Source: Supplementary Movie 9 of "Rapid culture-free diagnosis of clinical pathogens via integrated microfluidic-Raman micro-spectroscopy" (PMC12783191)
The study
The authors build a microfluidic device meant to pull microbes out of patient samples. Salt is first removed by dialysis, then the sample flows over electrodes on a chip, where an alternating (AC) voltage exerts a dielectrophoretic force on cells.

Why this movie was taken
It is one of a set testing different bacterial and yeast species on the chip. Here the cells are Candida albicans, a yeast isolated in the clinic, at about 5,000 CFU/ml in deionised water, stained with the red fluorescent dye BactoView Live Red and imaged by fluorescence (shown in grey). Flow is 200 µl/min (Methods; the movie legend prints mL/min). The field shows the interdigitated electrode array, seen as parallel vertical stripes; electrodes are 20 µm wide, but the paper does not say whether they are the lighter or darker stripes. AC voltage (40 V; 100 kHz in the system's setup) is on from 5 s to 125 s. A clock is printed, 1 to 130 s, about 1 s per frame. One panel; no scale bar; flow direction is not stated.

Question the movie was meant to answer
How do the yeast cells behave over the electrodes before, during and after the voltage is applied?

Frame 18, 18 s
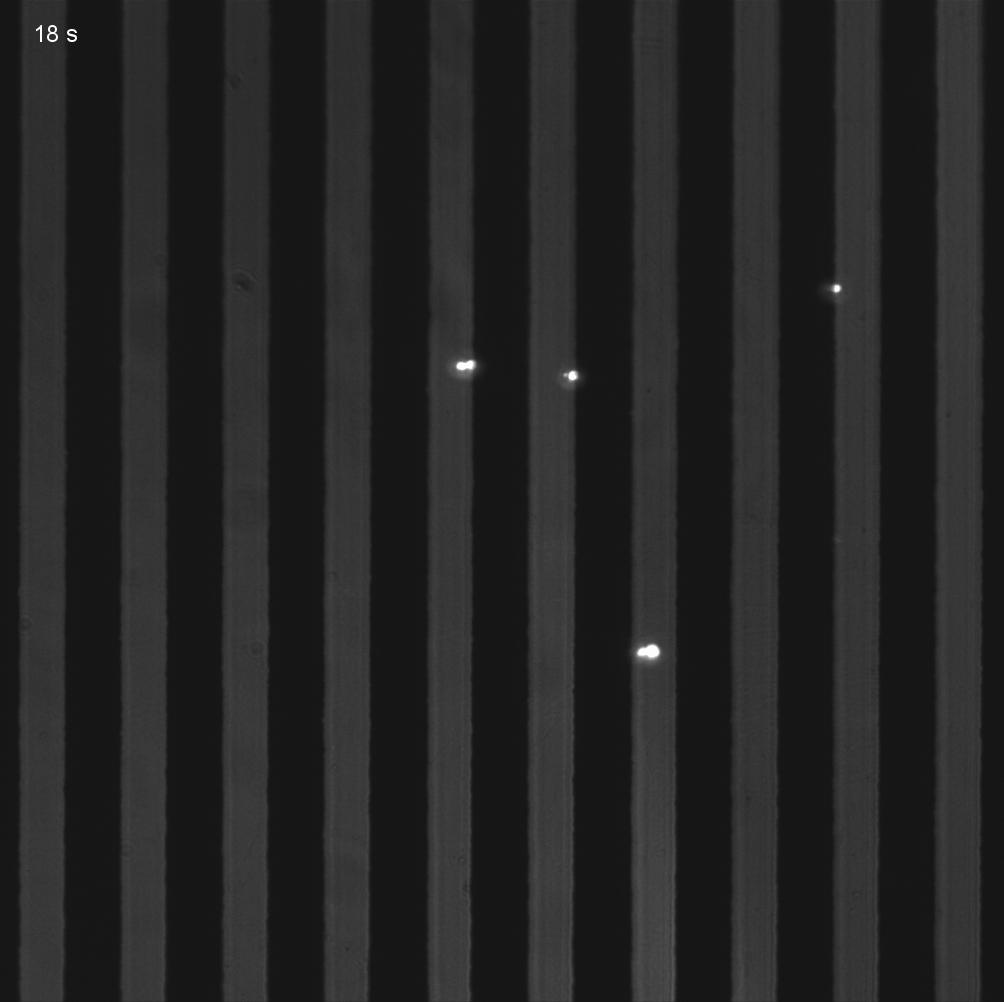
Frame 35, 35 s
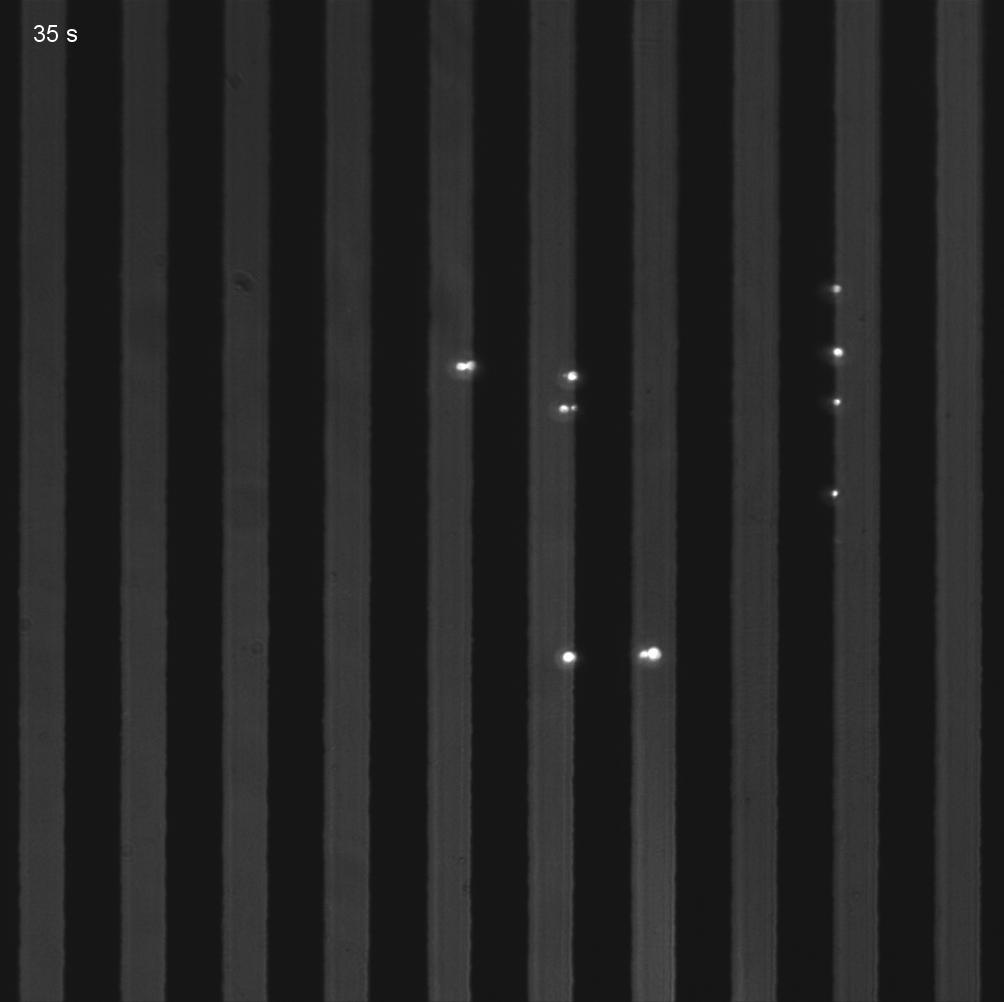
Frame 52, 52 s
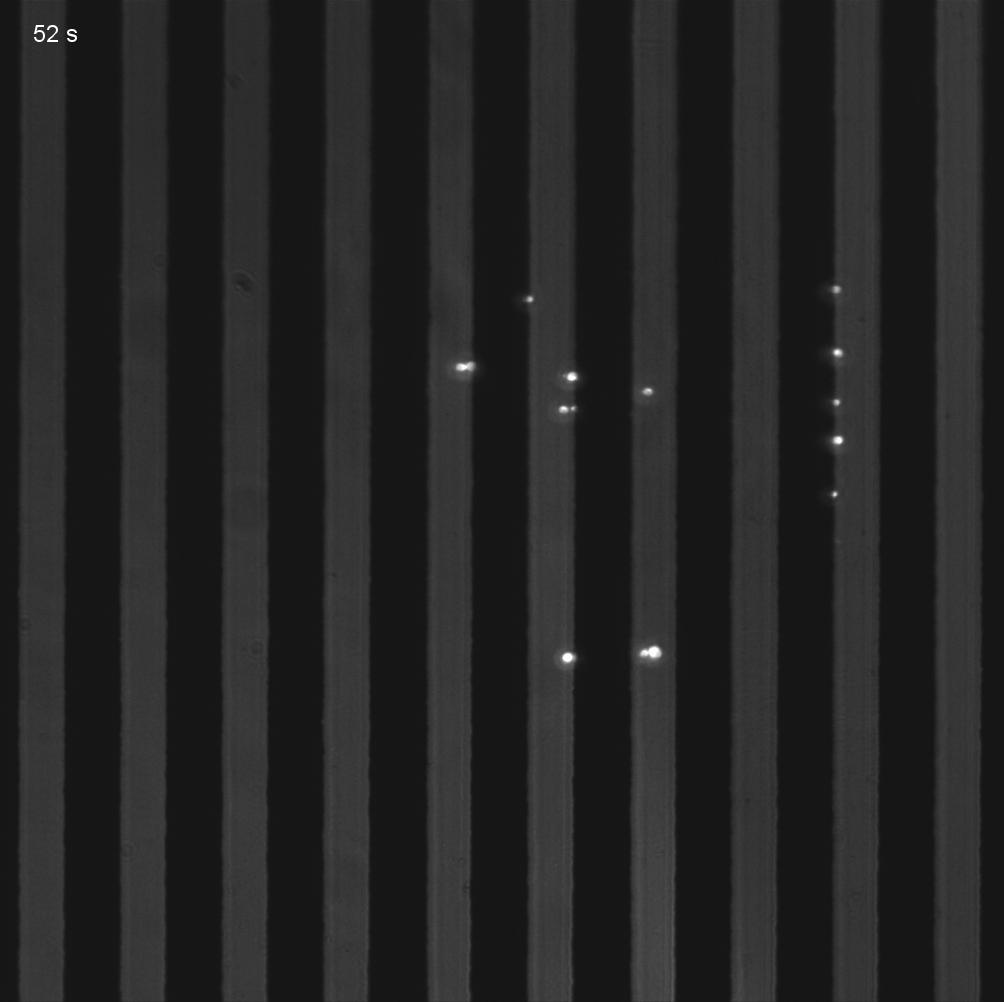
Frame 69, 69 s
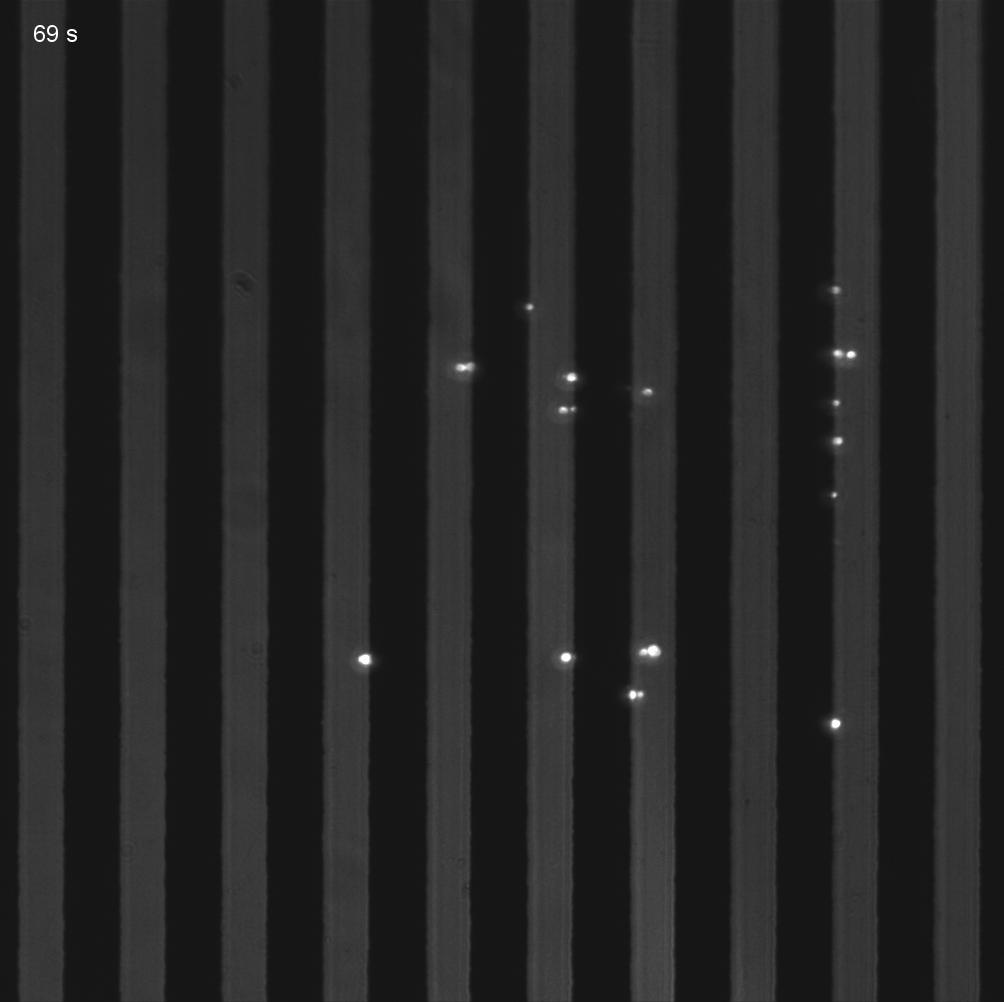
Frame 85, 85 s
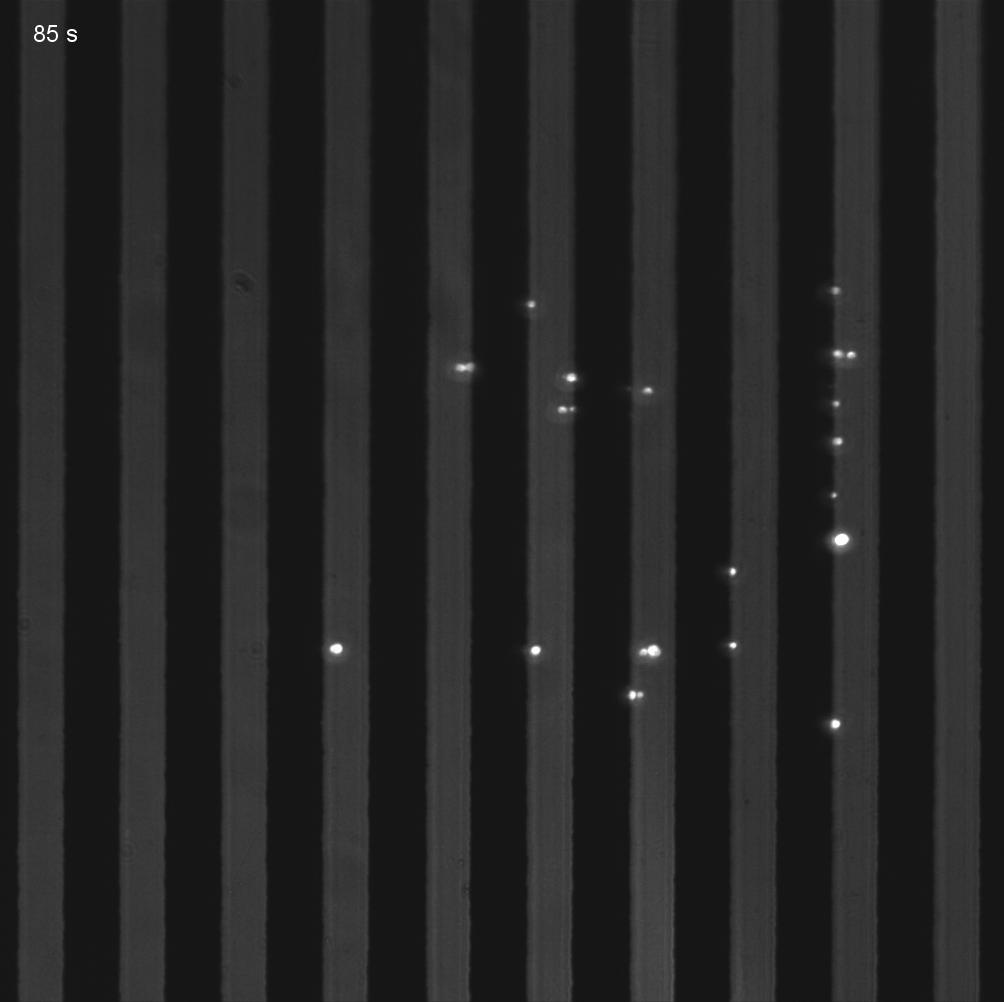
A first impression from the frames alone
The edge a yeast lands on depends on which part of the array it is in, with a mirror switch near the middle. The notes treat left and right landings as mixed. Sorted by stripe, they are not. On the 1st, 3rd, 4th, 5th and 6th lighter stripes, isolated bodies mostly first settle at or near the right edge. The exceptions are one dim cell on the 6th (51 s) and a very dim speck on the 5th (108 s). On the 7th, 8th and 9th, every isolated arrival lies at the left edge or left of the middle. The preferred edge therefore flips around one darker stripe. Steady drag in one direction should favour the same edge everywhere, and the edges should be electrically equivalent. Inference: recirculating fluid (AC electroosmotic or electrothermal), a field asymmetry, or unequal edges could steer cells. The hops at 80 and 83 s start from the preferred right edges, so the preferred edge is not the only stable trap.

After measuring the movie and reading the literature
Yeast landing-side switch in one movie only
In one movie, 8 of 10 yeasts first caught on the left part of the electrode array sat on the right side of a stripe while all 14 caught on the right part sat on the left side, but none of five other movies showing the matching electrodes repeats this switch, so it is not a property of the array and its cause in this movie is untested.

The missing test comes first. To tell chance from unequal electrodes one needs a second C. albicans recording on this array. None is supplied. The next best test, the matching electrodes in other species, came out against a position rule.

The device holds microbes against flow by pulling them to the high-field edges of electrode strips. In this movie the reported pattern is there: of 24 isolated first landings, 8 of 10 on lighter stripes 1 to 6 lie on the right, and 0 of 14 on stripes 7 to 9. It survives leaving out any stripe, stricter detection and moved midlines, and matching for brightness. Counting stripes rather than cells, and letting the switch fall anywhere, p is 0.03. Twenty-four events, singled out after viewing, are modest evidence.

The roughness of each stripe edge is a fingerprint. It matched 17 or 18 of 20 edges in each of five companions, displaced by roughly one stripe. These are therefore the same electrodes, or sister chips from one mask. None of the five repeats the switch. C. glabrata gives 16 of 23 right landings on the first group and 11 of 17 on the second; C. parapsilosis 7 of 14 and 5 of 15; S. capitis 8 of 35 and 3 of 11; E. coli 7 of 51 and 8 of 27. K. pneumoniae, 13 of 130 and 14 of 62, tends the opposite way. A planted switch of equal strength would almost always have been found; a weaker one could be missed in C. parapsilosis.

What is general is plainer. The bacteria counted mostly land at the left edge. The dark stripes are the opaque electrodes and the upstream chevrons lie on the right, so the left edge is, by inference, the upstream edge of the next electrode. The yeasts counted are less strictly placed. Three C. albicans bodies later left right edges towards the left, which fits a weaker hold there; three events prove nothing.

The cause of the grouping in this movie is untested. Chance is likeliest; residue or passing flow differences that day remain possible. A permanent mirror point or edge shape is unlikely. Size alone is insufficient, though right-edge bodies were brighter here and in E. coli. Electroosmosis was not measured; a related bead study, at lower voltage, calls it negligible at 10-200 kHz.

The source paper reports edge capture, and Fig. S4 shows these cells, but I found no comparison of sides. No such switch appeared in the searches.

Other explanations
(a) Session-specific local effect, such as residue or a transient flow difference on these electrodes, about 20%. For: the split survives all robustness tests. Against: nothing visible; not directly testable without a same-day repeat. (b) Permanent unequal edge shapes, about 4%: the matching edges give no switch in 5 of 5 companions. Caveat: a fingerprint could come from a shared mask, so these may be sister chips. (c) Array-scale recirculation or field mirror point, about 3%: should recur at the matching electrodes, at the same 40 V and flow; it does not in 5 of 5, and K. pneumoniae tends the other way. A C. albicans-only flow effect is not excluded. (d) Size sorting alone, about 6%. For: right-edge bodies are brighter in C. albicans (28,590 v 17,186, p = 0.025) and E. coli (p = 0.033); f correlates with brightness in C. albicans (rho 0.59). Against: no such difference in the other four movies; brightness is equal in the two halves (p = 0.79); split survives size strata (p = 0.0004). (e) Detection or drift artefact, about 2%. Alternating polarity: odd v even stripes p = 0.36.

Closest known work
Nearest opened: PMC12566736 (passages): beads on interdigitated electrodes in dilute medium collect at electrode edges where positive dielectrophoresis dominates (10-100/200 kHz) and mid-electrode at lower frequency. Same: edge capture near 100 kHz. Differs: beads, 3-5 V, no yeast, no side or stripe comparison in the passages read. PMC6175930 (passages): E. coli concentrated at facing electrode edges by dielectrophoresis with electroosmosis; two electrodes, so no position test. PMC12783191 (source, passages and figures): edge capture in this very movie, no side analysis found. Not opened, abstracts only: PMC9026825, PMC7345043. Left as new: only an unreplicated side count in one movie.

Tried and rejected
Motion streaks to read flow direction: none above noise, no positive control, uninformative. E. coli stripe-9 flip, p = 0.0017: my own stripe-assignment error; corrected any-cut p = 0.26. K. pneumoniae trend: opposite to the claim, p = 0.026 registered, 0.056 with the cut free. First raw thresholding contaminated by stripe drift and the clock. Row and arrival time do not predict side in C. albicans (rho -0.08, -0.24). Fingerprint control: before against after in the same movie 0.82-0.91, wrong shifts about 0.26, right shifts 0.77-0.90 in the four species movies tested. Not run: a second C. albicans recording, or tracer beads (none available); five further companion movies were beyond the opening limit.

